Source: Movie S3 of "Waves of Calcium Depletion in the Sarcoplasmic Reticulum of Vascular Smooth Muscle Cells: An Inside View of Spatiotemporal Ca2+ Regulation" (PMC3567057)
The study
The authors use cultured rat aortic smooth muscle cells (passage 9 to 13) to follow calcium inside the sarcoplasmic reticulum (SR), the cell's internal calcium store, when the cells are stimulated with the vasoconstrictor endothelin-1 (ET-1).

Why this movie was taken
It looks at the SR signal within a single cell given 100 nM ET-1 in a bath with no added calcium (no chelator). The cell expresses D1SR, a CFP/YFP FRET sensor held in the SR lumen by a calsequestrin sequence; its FRET signal rises when luminal calcium rises. The matching figure shows the FRET channel. The image is pseudo-coloured by intensity, apparently from dark blue (low) through green to yellow and red (high). Single panel, 63x objective, images 10 s apart. In the paper's described protocol, calcium is removed at 300 s and ET-1 added at 600 s; whether the movie covers these steps is not stated. No clock, labels or scale bar are visible in the frames seen, and some frames are repeats.

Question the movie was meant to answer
How does the SR calcium signal change over time in different parts of the cell under ET-1?

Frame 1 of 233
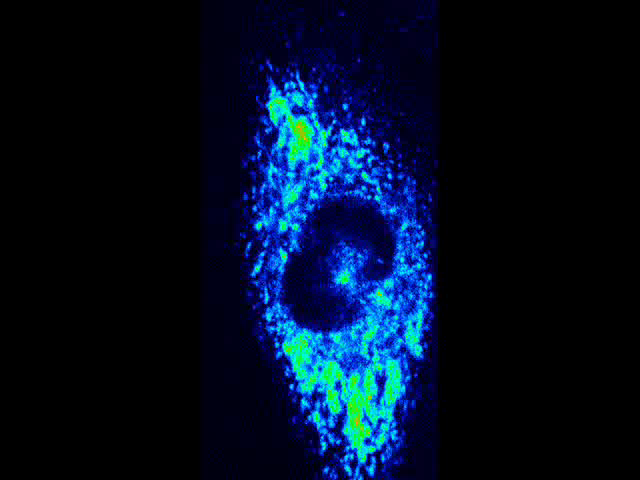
This smooth muscle cell keeps its releasable calcium in the SR, a continuous membrane network in which SERCA pumps load calcium from the cytosol and calsequestrin buffers it. ET-1 normally acts through Gq-coupled receptors and phospholipase C to make IP3, which opens IP3 receptors on the SR; ryanodine receptors can add to the release. The store then refills by SERCA, drawing partly on calcium entering from outside, including store-operated entry. With no calcium added to the bath, that supply is largely cut, so the experiment asks how far each part of the SR empties and whether it can recover by recycling released calcium.

D1SR outlines the store now: the signal is granular and net-like through the cytoplasm, strongest in patches toward both ends of the cell, weaker along the flanks, and excluded from most of the nucleus. A signal island within the nuclear outline is probably SR in a nuclear fold or lying over the nucleus. The patches may hold more calcium, but dense SR or abundant sensor would look the same in a single FRET channel, so only change over time will be informative. The store appears loaded and probably unstimulated, though one frame cannot establish either.

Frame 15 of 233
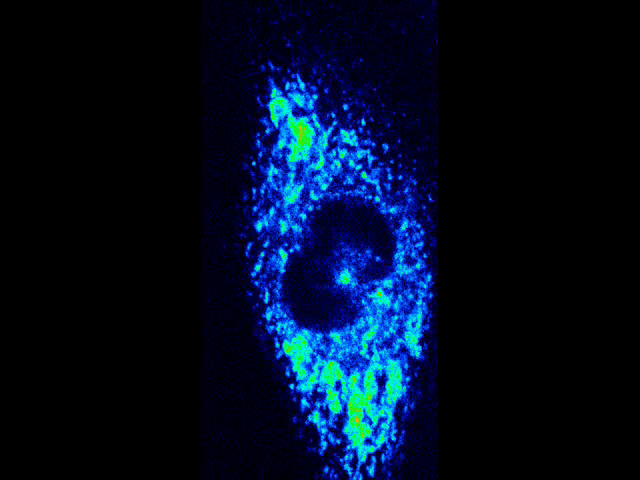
The SR keeps its calcium over this interval, with no sign of a store-wide release, although D1SR slips by about 6% at the far end of the cell and 9% on the half above the nucleus. It still holds strong patches at both ends and its net-like pattern around the nucleus. The nuclear interior and the bath beyond the cell, which contain no sensor, dim by at least as much, so overall image brightness or focus explains this slip better than calcium leaving the store. SERCA is probably returning calcium about as fast as it leaks out; a nearly steady level doesn't show that the store is idle.

Some granules beside the nucleus also fade or rearrange, and the diffuse part of the signal island within the nuclear outline weakens while its bright core persists. All of this happens in a single step, with repeated images on either side, so the interval holds only two real time points, perhaps 10 s apart. SR tubules in living cells can remodel that quickly, and a slight focus shift would look similar, so I wouldn't read this as local calcium release. Nothing here shows that ET-1 has acted yet.

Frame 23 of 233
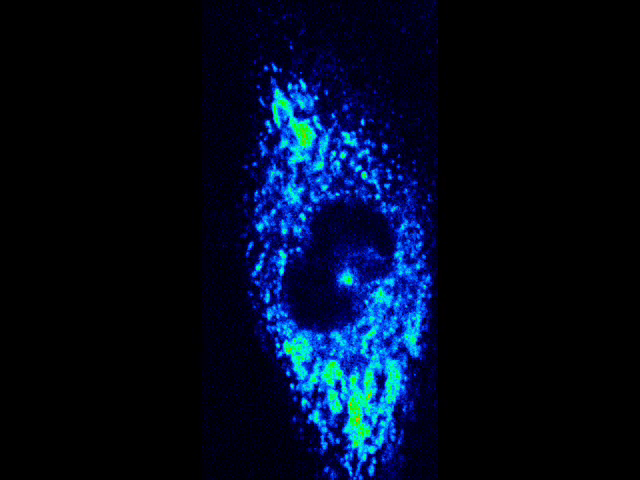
The SR is still largely loaded, but D1SR now reads slightly lower across the whole cell. In the latest step it falls about 10% on the half above the nucleus and about 8% in the dense network at the opposite end, and strong spots thin out by about a quarter in both. The core of the island within the nuclear outline falls too, by about 5%. The network between the upper patches and the nucleus looks thinner, but the same granules and strands can be followed throughout, so it is not breaking up.

A small net calcium loss would fit: with little calcium entering from outside, SERCA may not fully replace what leaks out, and early IP3 receptor opening is also possible. I hold this loosely, because the sensor-free nuclear interior and the bath beyond the cell dim by a similar fraction. A change in overall image brightness or focus would do that, and bleaching could add to it. Nothing here points to one region releasing calcium before another. A continued decline over the next time points, without a matching fall outside the cell, would favour real depletion.

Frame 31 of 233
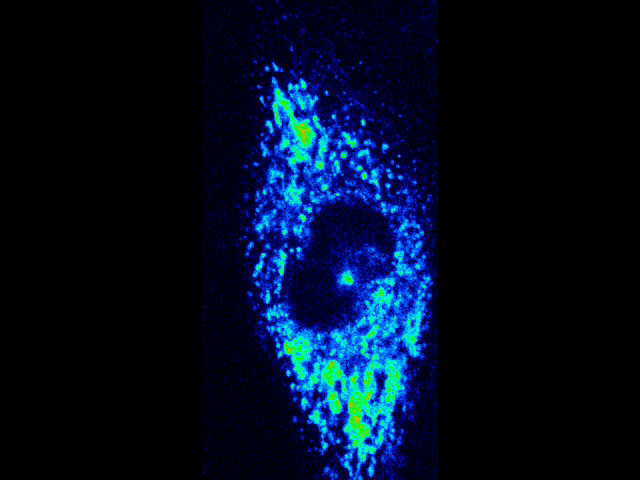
The SR remains loaded, and the small dip noted earlier has reversed instead of deepening. D1SR rises by about a tenth at both ends of the cell: the dense patch above the nucleus regains its strong core, the network between there and the nucleus brightens, and the opposite end gains strong spots. The change comes in one step after a run of repeated images, so it is a single new time point.

The last note's possible net calcium loss, or early ET-1 release, now looks unlikely, and bleaching alone could not reverse like this. SERCA recapturing leaked calcium could raise the luminal level without added external calcium. However, the sensor-free nuclear interior and the bath beyond the cell brighten by about a fifth in the same step, which luminal calcium would not do. Granules and strands along the nuclear border also change shape, and the core of the island within the nuclear outline gains only a few percent. A shared brightness or focus change, with some tubule movement, is the simpler reading.

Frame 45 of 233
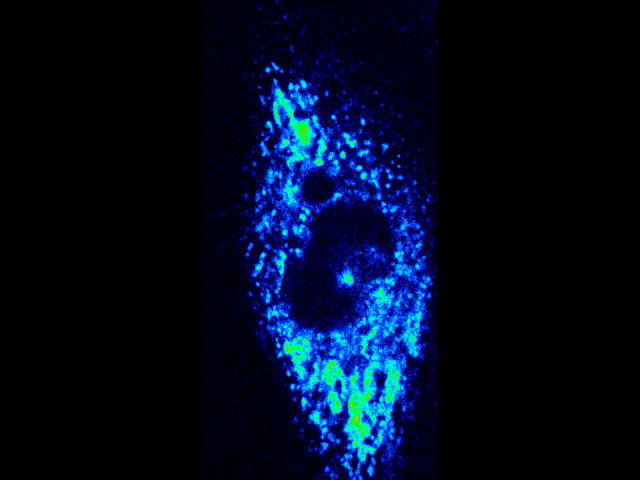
The SR signal has vanished from a round area just above the nucleus, about a quarter as wide as the nucleus. In a single step D1SR there falls to the same level as the sensor-free nuclear interior, leaving a sharply bounded circle with granules along its rim. A smaller gap opens beside the dense patch at that end. Both then persist unchanged through repeated images.

Two readings compete. A fluid-filled vacuole, perhaps a large macropinosome, may have swelled or moved into the section. Alternatively, SR calcium may have been lost locally: a dark area appears at the same, sixth, time point in another cell in the authors' companion movie, which they title an ET-induced SR calcium depletion wave. That coincidence makes an ET-1 link plausible, though no addition is marked here. I favour displacement. An emptied SR should keep its sensor and some of its fluorescence, unless the display cuts off low signal, and granules beside the circle shift slightly outward while distant ones stay put.

D1SR also falls by about a tenth across the cell, but the bath beyond it dims even more, so brightness or focus probably explains that. The rest of the store remains substantially loaded.

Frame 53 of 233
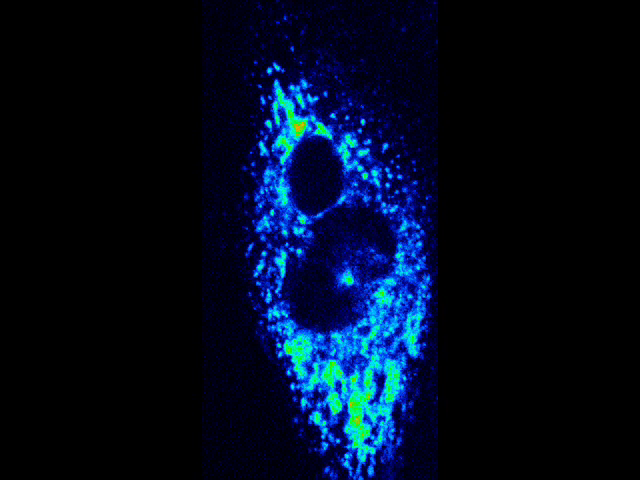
The D1SR-free compartment is expanding beside the nucleus and pushing the SR aside, as a swelling fluid-filled vacuole would. It enlarges in two steps, to more than four times its first area, becoming an oval a little under half as wide as the nucleus that extends toward the dense patch. Strands and granules around it are shifted outward and packed against its rim, while those far from it stay still, and a thin line of D1SR remains between it and the nucleus. An advancing calcium-depletion front would darken granules where they stood rather than carry them along, so the movement favours physical expansion over the depletion reading, without excluding some calcium loss at the same site. Fluid entry or vesicle fusion could drive such growth. Swollen SR with diluted sensor is less likely but not excluded, and an ET-1 link remains plausible but unproven.

The store elsewhere does not empty. D1SR recovers in the dense patches at both ends in the first step and slips again slightly in the second, so the last dip was probably another fluctuation. The strongest core beside the compartment may reflect compacted SR as much as higher luminal calcium.

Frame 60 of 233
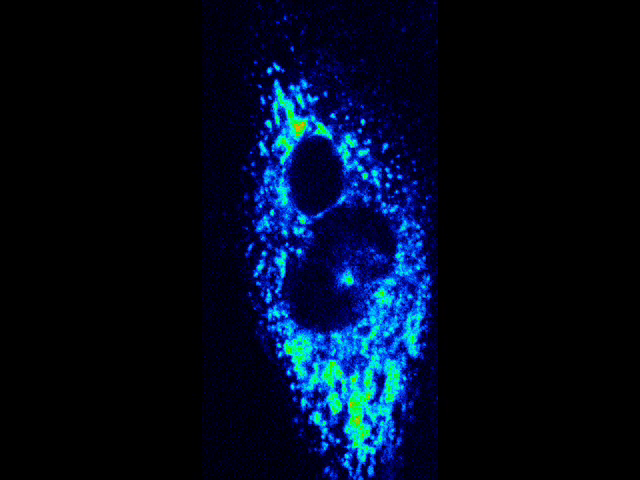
The SR shows no measurable change here: D1SR keeps the same strength in the dense patches at both ends, the same granules along the flanks, and the same bright core within the nuclear outline. The probable vacuole also keeps its size, with the thin line of D1SR still separating it from the nucleus.

Even individual granules, which shifted between earlier time points, match throughout, so these frames are probably repeats of one recorded image. The lack of change therefore can't show that SERCA uptake is balancing leak, or that the vacuole has stopped swelling. It only confirms that, at this time point, the store is still substantially loaded and there is no sign of ET-1-driven emptying.

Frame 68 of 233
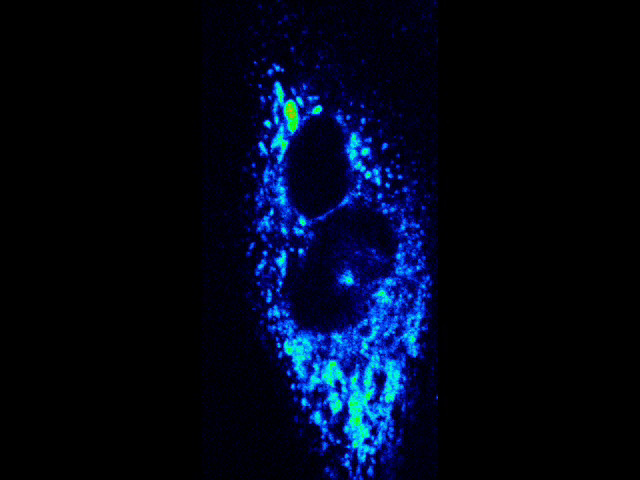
The probable vacuole is still swelling, now mostly away from the nucleus, and is remodelling the SR around its far end. The D1SR-free space lengthens in two steps, separated by repeated images, while the thin line of D1SR against the nucleus nearly holds its place. In the dense patch, the strongest core and adjoining strands give way to a smooth ovoid body, and a smaller one lies at the vacuole's tip, which moves outward with the rim in the second step. Local SR has probably been compacted, or has dilated or pinched into vesicles; one optical section can't show whether these bodies remain connected to the network.

Meanwhile D1SR falls at both steps, by about a fifth in total at the opposite end, and the core within the nuclear outline dims too. Two successive, cell-wide declines could mean modest net calcium loss, through leak or early ET-1-driven release. But the sensor-free nuclear interior and the bath beyond the cell lose at least as large a fraction, so a brightness or focus change is the likelier main cause, and bleaching could contribute. The large ovoid stays bright, perhaps because it retains calcium or concentrates sensor. The store is far from empty.

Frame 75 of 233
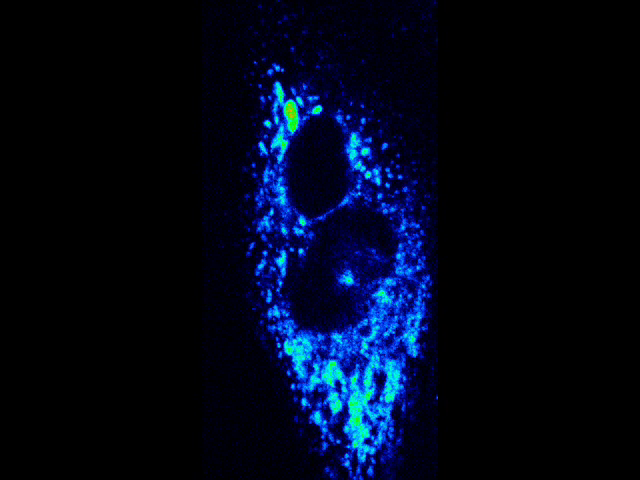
The SR and the probable vacuole show no measurable change. D1SR keeps the same strength in the large ovoid body, the dense network at the opposite end and the core within the nuclear outline. Even the small granules beside the vacuole, which shifted at earlier real time points, stay in place, so these frames are probably repeats of one recorded image.

The pause therefore can't show that the recent modest decline in D1SR has levelled off, that SERCA uptake now matches leak, or that the vacuole has stopped growing. It only confirms the state already reached: a partly dimmed but still substantially loaded store, with no sign of wholesale ET-1-driven emptying. The next real time point should show whether the decline continues, as net calcium loss would predict, or reverses like the earlier dips.

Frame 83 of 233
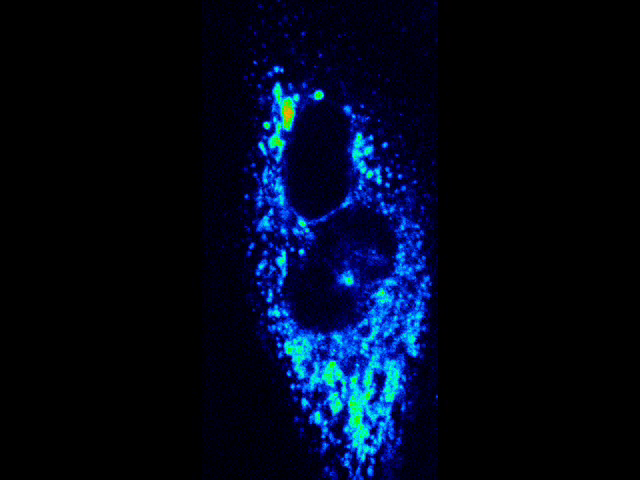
The SR has reversed part of its recent dimming over what are two new time points, so the decline has not continued. D1SR rises about 8% in the dense network at the opposite end, with strong spots returning, and about 13% in the core within the nuclear outline, mostly in the latest step. Continuing net calcium loss now looks unlikely as the cause of the earlier fall. SERCA recapture could give such a rise, but the sensor-free nuclear interior and the bath beyond the cell brighten at least as much, so brightness or focus is the simpler cause. No store-wide ET-1-driven emptying is evident.

The probable vacuole keeps swelling away from the nucleus. Its far end advances in both steps and the small SR body at its tip moves outward with it, while the thin D1SR line on the nuclear side holds its place. The growth is now modest, about a tenth in area per step.

The large ovoid's core brightens in the latest step, as does a neighbouring SR cluster. Because the wider network rises too, this is weak evidence for a local gain in luminal calcium; packing and reshaping probably add to it.

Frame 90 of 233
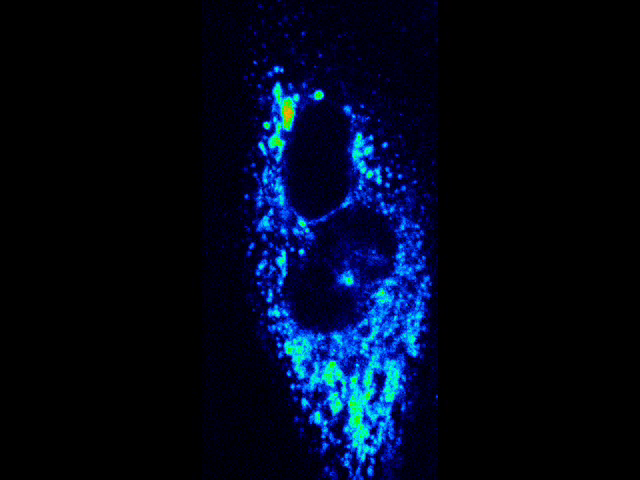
The SR and the probable vacuole show no measurable change. D1SR keeps the same strength in the dense network at the opposite end, in the core within the nuclear outline and in the large ovoid beside the vacuole. The vacuole's rim, the small SR body at its tip and even the scattered granules around it hold their positions, although all of these shifted at earlier real time points, so these frames are probably repeats of one recorded image.

The stillness therefore can't show that SERCA uptake matches leak, or that the vacuole has stopped swelling. Nor can it settle whether the recent rise in D1SR, in the ovoid and across the network, came from calcium, focus or overall brightness, because no new time point tests whether it lasts. At this moment the store is still substantially loaded, with no sign of wholesale ET-1-driven emptying.

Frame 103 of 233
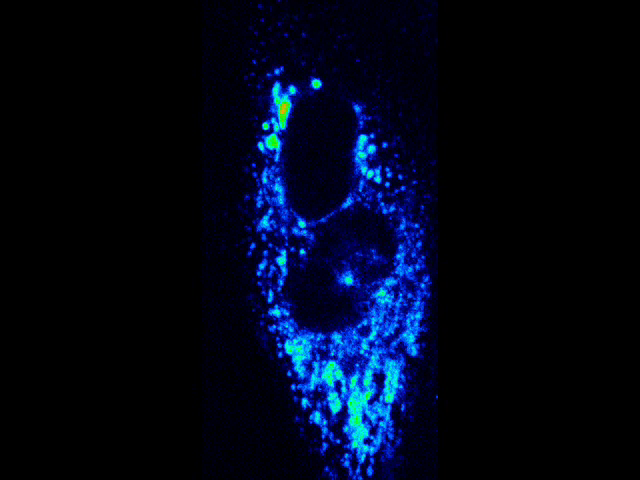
The probable vacuole is still swelling, pressing the SR around its far half outward. Its D1SR-free space lengthens and widens in what are two new time points, gaining about a quarter in area. The small SR body at its tip moves farther from the nucleus and the SR on both sides shifts outward, while the thin D1SR line by the nucleus stays put. The nucleus probably resists displacement more than the peripheral cytoplasm does.

The large ovoid narrows against the rim and its strongest core shrinks slightly, yet the core lasts through both steps, so its earlier brightening was not a brief flicker. The neighbouring SR cluster becomes more compact and brighter even as the wider signal falls, which fits local packing. The SR on the other flank looks more like separate rounded beads. Compaction, or dilation and vesiculation of tubules, could explain this without any calcium change.

Across the rest of the network D1SR falls by about a tenth, undoing the last rise. The bath beyond the cell dims at least as much, so brightness or focus fits better than leak, and bleaching could contribute. The store remains substantially loaded, with no clear store-wide ET-1-driven release.

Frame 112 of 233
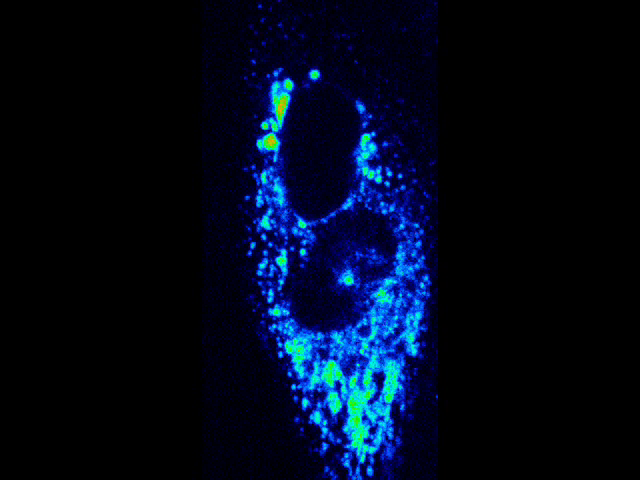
The SR remains well loaded, and in the latest step D1SR rises by roughly a tenth across much of the cell. Strong spots multiply in the dense network at the opposite end, the core within the nuclear outline brightens, and the compact cluster beside the vacuole gains a stronger core. This reverses the dimming in the last note, so bleaching can't be the main cause of these swings. SERCA recapturing leaked calcium could produce the rise without outside supply, but the nuclear interior and the bath beyond the cell brighten with it, so a brightness or focus change is more likely. Either way, it is not the fall that store-wide ET-1-driven emptying would give.

The probable vacuole keeps growing away from the nucleus in what are two new time points. The small SR body at its tip moves outward in each, while the thin D1SR line by the nucleus holds. The large ovoid is now drawn into a teardrop along the rim, as lateral compression would produce. The cluster's brightening probably combines packing with the wider rise, so it is weak evidence for a separate local calcium pool.

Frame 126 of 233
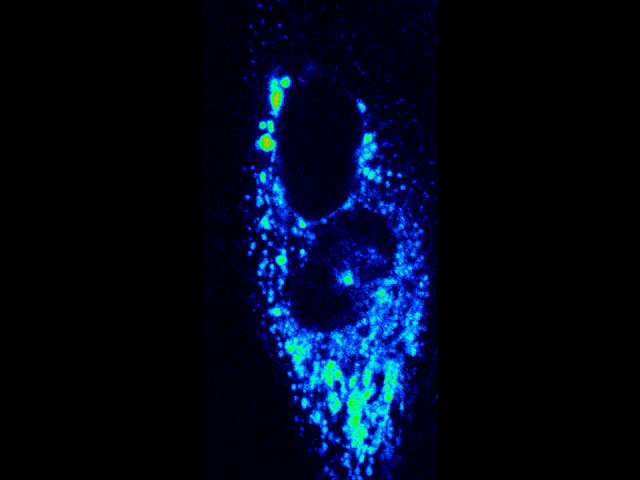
The SR loses one small piece from view while the store as a whole stays loaded. The rounded body at the vacuole's tip, which had been moving outward with the rim, dims in one step and is almost gone in the next, leaving only a faint smear. The swelling vacuole has probably pushed it out of the optical section. Calcium loss from a detached vesicle, or its rupture, would look similar, but D1SR shows no matching fall in the bodies nearby.

The probable vacuole is still pressing outward in what are probably two new time points. The ovoid, lately a teardrop, becomes a narrower spindle against the rim and its strongest core shrinks, while the thin D1SR line by the nucleus holds. The compact cluster's core weakens and then returns, so I read that as fluctuation.

D1SR in the dense network at the opposite end and within the nuclear outline stays about as strong. The previous modest rise has therefore largely held, and ET-1-driven emptying is still not evident.

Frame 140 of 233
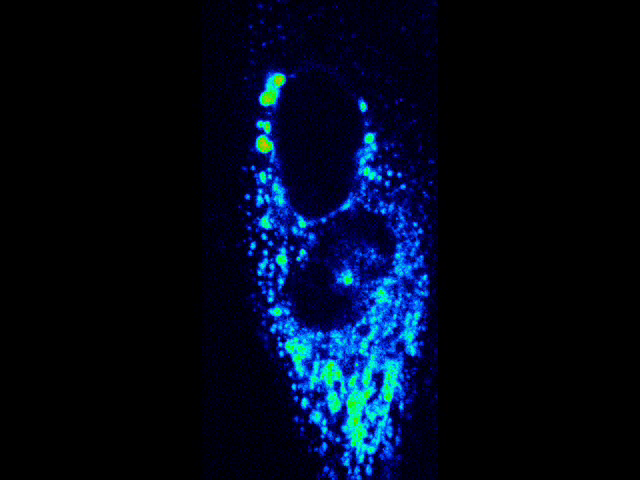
The swollen SR beside the vacuole's far end is changing shape while the store as a whole stays loaded. Over what are probably two new time points, the spindle first draws against its neighbouring small bead. It then rounds up, leaving two bright bodies joined by a dimmer bridge of D1SR. The bead enlarges and gains a strong core. Membrane tension could bead a dilated tubule this way, and fusion with exchange of sensor or calcium is possible, but one section can't prove a shared lumen or exclude movement into focus.

The vacuole has not shrunk, so this rounding weakens my view that lateral compression alone shaped the spindle. The vacuole's flanks barely move now, suggesting slower growth. A faint D1SR line arches over its tip, perhaps stretched SR.

D1SR stays about as strong in the dense network at the opposite end and within the nuclear outline. The bead's gain is therefore local, and ET-1-driven emptying is still not evident.

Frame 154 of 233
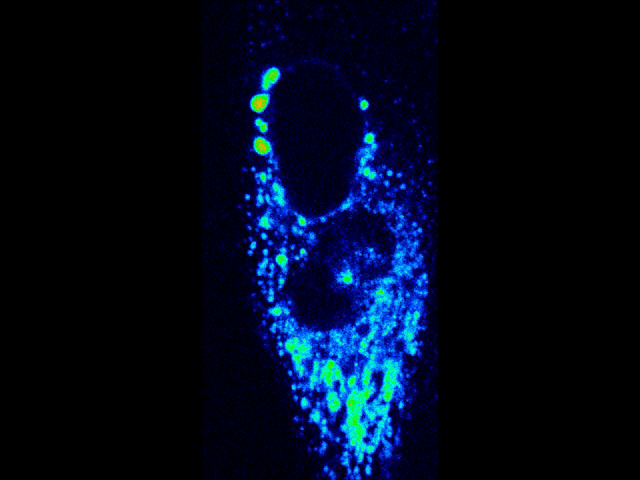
The SR beside the vacuole's far end is pulling apart into separate swellings, while the store as a whole stays loaded. Over what are two new time points, the bridge between the two bright bodies thins and the larger body tapers toward it. That body then rounds up, leaving only a narrow neck at most. Membrane tension drawing a dilated tubule into beads would fit this, and it weakens the fusion idea from the last note. A thread of SR too thin to resolve could still join the lumens.

The outer bead elongates and loses its strong core as the larger body gains one. Membrane and sensor redistribution could cause this, so I wouldn't infer separate calcium handling.

The faint D1SR arch moves outward and the rim on the beaded flank moves about as far, so the probable vacuole is still lengthening and widening; only the opposite flank holds still. D1SR holds in the dense network at the opposite end and within the nuclear outline, again without evident store-wide ET-1-driven emptying.

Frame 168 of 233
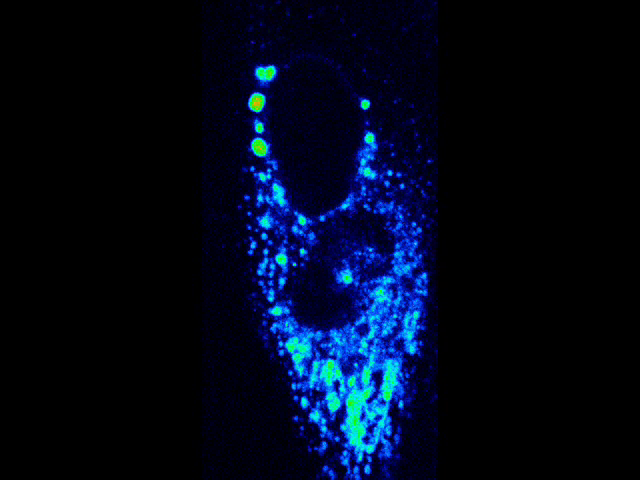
The SR along the vacuole's far flank is finishing its break into separate rounded bodies, while the store as a whole stays loaded. Over what are probably two new time points, the large body loses the point that faced its outer neighbour and rounds up, and a clear gap opens between them. Recoil after a neck thins or breaks would do this, which supports tension-driven beading, though an unresolved thread could still link the lumens. The outer bead shortens and becomes two-lobed, either dividing further or folding on itself. The small pair between the large body and the compact cluster becomes a single spot, by merging or by one leaving the section.

The cluster rounds and its strongest core fades, while the large body keeps most of its own. With shape changing too, this needn't mean local calcium release.

The faint D1SR arch moves outward again and the beaded flank shifts slightly, so the probable vacuole is still growing. D1SR weakens only marginally at the opposite end, within earlier fluctuations, so ET-1-driven emptying remains unproven.

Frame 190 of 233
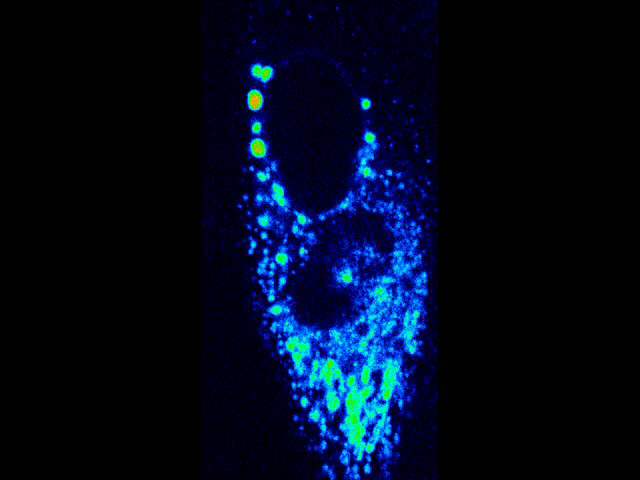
The rounded SR bodies beside the vacuole keep their high D1SR signal after separating, so pulling apart has not emptied them. Over what are probably two new time points, the large body stretches slightly along the rim and gains a stronger core. The compact cluster also regains some of its core, which weakens local calcium release as the reason for its last fading. SERCA in these membranes could be reloading them, but D1SR also rises slightly in the lone bead on the opposite flank and in the dense network beyond the nucleus. A small store-wide fluctuation or a focus shift would explain that shared rise more simply.

The outer bead stays two-lobed: its lobes tilt and the cleft between them sharpens, but they have neither separated nor merged. The beaded flank shifts slightly outward, as does the faint D1SR arch, so the probable vacuole is still growing slowly. The store remains loaded, again without evident ET-1-driven emptying.

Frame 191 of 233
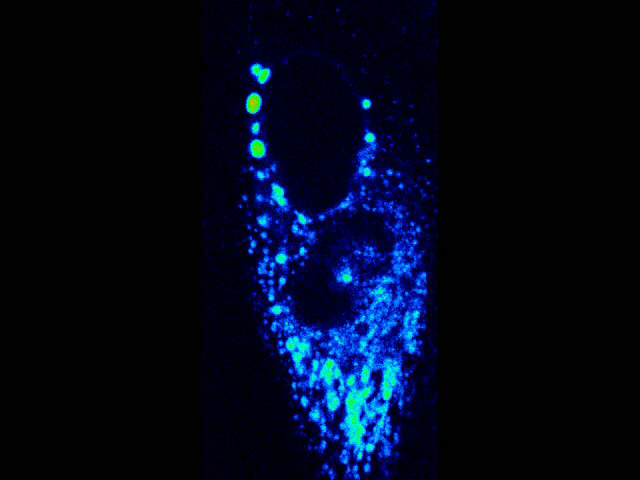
The SR loses about 15% of its D1SR signal in the dense network beyond the nucleus, and a similar share in the core within the nuclear outline, in one new time point. This is one of the largest single drops so far and more than cancels the rise in the last note. The large body and the compact cluster both lose part of their strong cores, and the beads on the opposite flank and the small granules dim as well. Because separated bodies and the continuous network fall together, a shared cause is more likely than local release. Most granules keep their shapes and positions, so SR rearrangement explains little of it. Net calcium loss, through leak or ET-1-driven IP3 receptor opening, would fit, but the nuclear interior and the bath beyond the cell dim by at least as much, which points to a brightness or focus change. The store remains substantially loaded.

The large body tilts along the rim and the outer bead's inner lobe lengthens, while the beaded flank edges outward. The probable vacuole is therefore still growing slowly, if at all.

